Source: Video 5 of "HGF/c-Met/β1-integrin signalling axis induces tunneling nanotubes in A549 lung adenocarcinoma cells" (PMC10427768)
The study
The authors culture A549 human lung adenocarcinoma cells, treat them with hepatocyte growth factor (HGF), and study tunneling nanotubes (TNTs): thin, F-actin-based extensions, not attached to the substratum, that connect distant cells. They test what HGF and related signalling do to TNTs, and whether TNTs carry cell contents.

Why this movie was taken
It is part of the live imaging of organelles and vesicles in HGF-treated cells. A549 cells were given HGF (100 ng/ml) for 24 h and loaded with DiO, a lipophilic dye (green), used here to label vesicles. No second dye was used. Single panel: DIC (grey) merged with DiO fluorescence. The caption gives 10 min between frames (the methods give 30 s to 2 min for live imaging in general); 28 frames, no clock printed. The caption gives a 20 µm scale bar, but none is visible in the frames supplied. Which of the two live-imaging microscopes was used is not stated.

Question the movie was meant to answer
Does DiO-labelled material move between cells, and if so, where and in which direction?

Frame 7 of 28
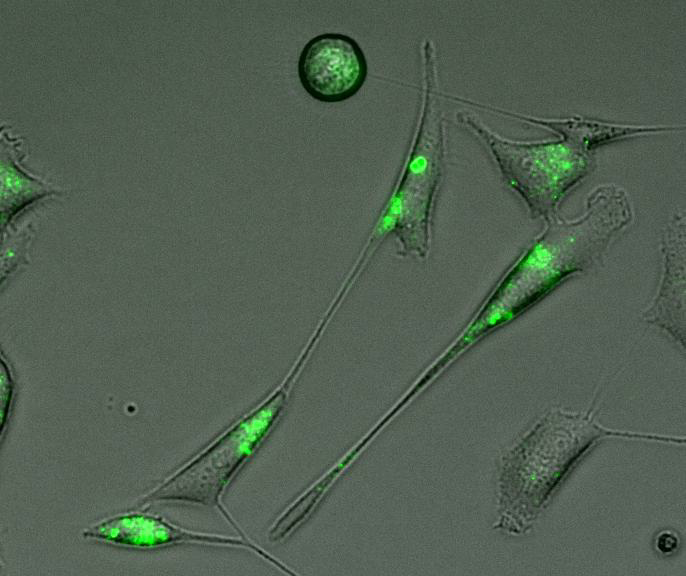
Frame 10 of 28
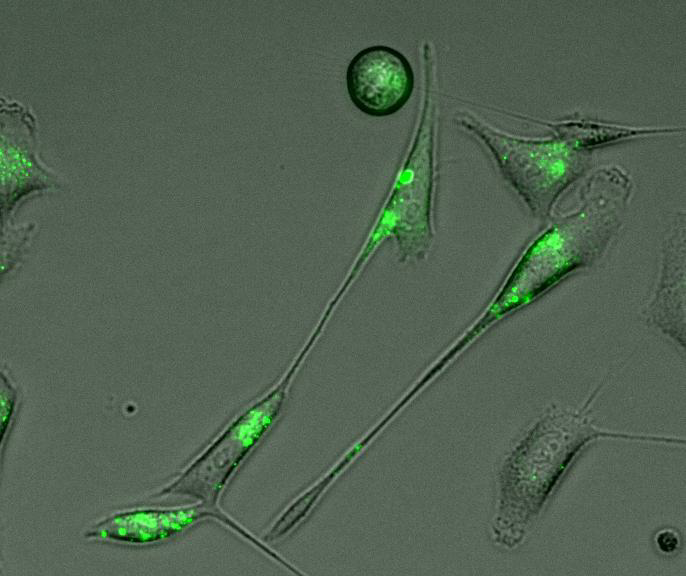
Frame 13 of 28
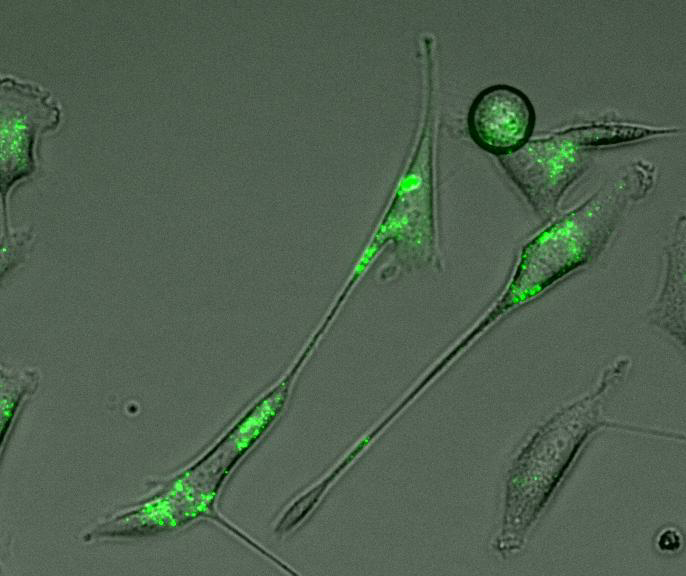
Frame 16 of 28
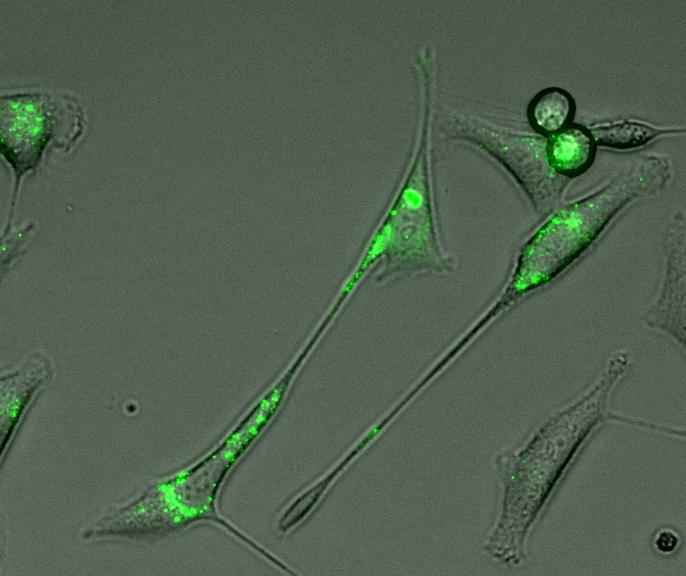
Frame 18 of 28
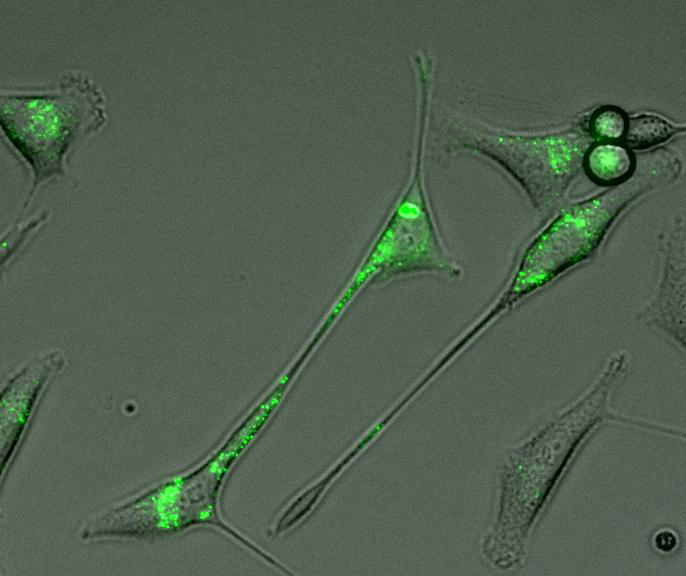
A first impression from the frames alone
A cell is carried in mitosis along the line of a thread toward its tethered neighbour. The sphere stays put for frames 1-6, then moves steadily, crosses over the upper cell's tail, divides (14-16), and its daughters keep going to the thin cell at the thread's other end. A thread runs along this path early on. Mitotic cells are known to attach weakly. As an inference, thread tension or pull by a partner could reel in a dividing cell; fluid drift is the main rival, but fixed debris and spread cells do not share the motion.

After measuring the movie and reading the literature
A dividing cell slides along a thread
In one filmed event, a rounded cell about to divide slid almost three of its own diameters in a straight line, along a thin thread, toward the neighbour at the thread's other end, and then split in two; what pulled or pushed it was not tested.

This rests on one cell in one of five movies, and no test of force or flow is possible with it.

Seen: a rounded cell sits for six frames, joined in appearance to a thin spindle-shaped cell about 250 pixels away by a straight thread that crosses another cell's tail. From frame 7 it leaves. Steps grow from 3 to 54 pixels per frame by frame 12, then halve on contact with the upper right cell. By frame 14 it has gone 202 pixels, nearly three diameters, at 15.8 degrees. The thread lies at 15-17 degrees in all of frames 1-11 and stays straight to about 0.4 pixel in ten of these eleven frames. Debris is fixed. The cell then furrows and becomes two spheres. The observation holds, except that the motion accelerates rather than being steady.

Inferred: fine fibres fan out from the far side of the sphere and others trail it. Mitotic cells keep small adhesions in retraction fibres (PMC9106588), hold neighbours better than matrix (PMC10104879) and shift more when fibres are severed (PMC7614879). The source's own Fig 2A shows a metaphase cell tied to a neighbour by actin fibres arrowed as TNTs. The simplest account is a tug of war in which the rear anchors yield and tension along the thread draws the cell to its partner, at about 55%. Whether the thread is a TNT, the thin cell's tail or the mitotic cell's own fibre cannot be told.

Against it: the thread fades as it shortens, its contrast falling from 16 to 3, and it is undetectable in frame 12, so only about half the journey was made with a visible thread. Its end at the sphere is hidden by the halo. The daughters then move another 120 pixels in nearly the same direction, through the thin cell's earlier position. By eye the thin cell also moves right, so this looks like co-movement, but my automatic track of it was poor. Drift guided by the thread therefore stays at about 23%; the search for floating tracers was inconclusive. Its weak points are the sudden onset, the changing speed and the near-halt at frames 21-22. Pulling by the upper right cell is less likely, because the fastest motion precedes contact.

Videos 1-4 hold no comparable tethered mitosis. The paper uses Video 5 only for vesicles and mentions division in general. What is left as new is a single example of a mitotic cell translated along the line of a thread. Cutting the thread with tracer beads present would settle the cause.

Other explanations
1. Fluid drift or convection of a loose cell, thread as guide or coincidence: about 0.23. For: mitotic cells are loose, direction stays nearly the same beyond the thread (13.0 against 15.8 deg), thread fades, no tracer, and the tracer search was inconclusive. Against: six still frames, 18-fold change in step size (2.9 to 54.1 px), track within 2 px of straight, trailing fibres, near-halt at frames 21-22.
2. Adhesion to and carriage by the upper right cell: about 0.12 as main cause. For: its protrusion extends left from frame 6 and touches the sphere from frame 12. Against: the fastest motion precedes contact and halves afterwards.
3. Autonomous crawling of the rounded cell: about 0.06. Against: spherical, no protrusion seen.
4. Stage drift, splice or display artefact: under 0.02. Fixed debris; the frame 20-21 background change comes after the event.
5. Two overlapping cells, not a division: under 0.03. Furrow, blebs and volume fit one division.

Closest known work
Nearest opened: PMC7614879. Same: mitotic cells held by retraction fibres; Ras-ERK activity severs fibres and increases displacement and reorientation. Differs: no transport over cell diameters toward a partner along a thread.
PMC10104879 (opened): mitotic cells strengthen adhesion to matrix poorly and to neighbours more; no relocation.
PMC9106588 (opened): kindlin loss at mitotic entry; small adhesions stay in retraction fibres; no relocation in the passages read.
PMC7226329 (opened): tumour microtubes guide nuclei after karyokinesis; nuclei inside tubes, not a whole cell outside. Its reference list gives Castro 2005, nanotubes during SW620 division: title only, not read, and the main unread lead.
PMC9806176 (opened): T24 nanotubes behave as tensed tubes; no cell hauled.
PMC10553821 (opened): fast migration after division; here motion starts before division.
Left as new: one example of a still-undivided mitotic cell translated 2.9 diameters along the line of a thread to its partner.

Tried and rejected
Stage drift, splice, brightness change: rejected. Floating-tracer test: inconclusive, only cell edges, fixed debris and single-frame specks detected. First thread fit failed in frames 9-12; the restricted fit worked in frames 1-11 and found nothing in frame 12. Automatic thin-cell tracking after frame 15: unreliable. Thread thickening as it contracts: not seen, it fades instead. Division along the thread: no, 45-55 deg off. Replication: no comparable event in V1-V4.

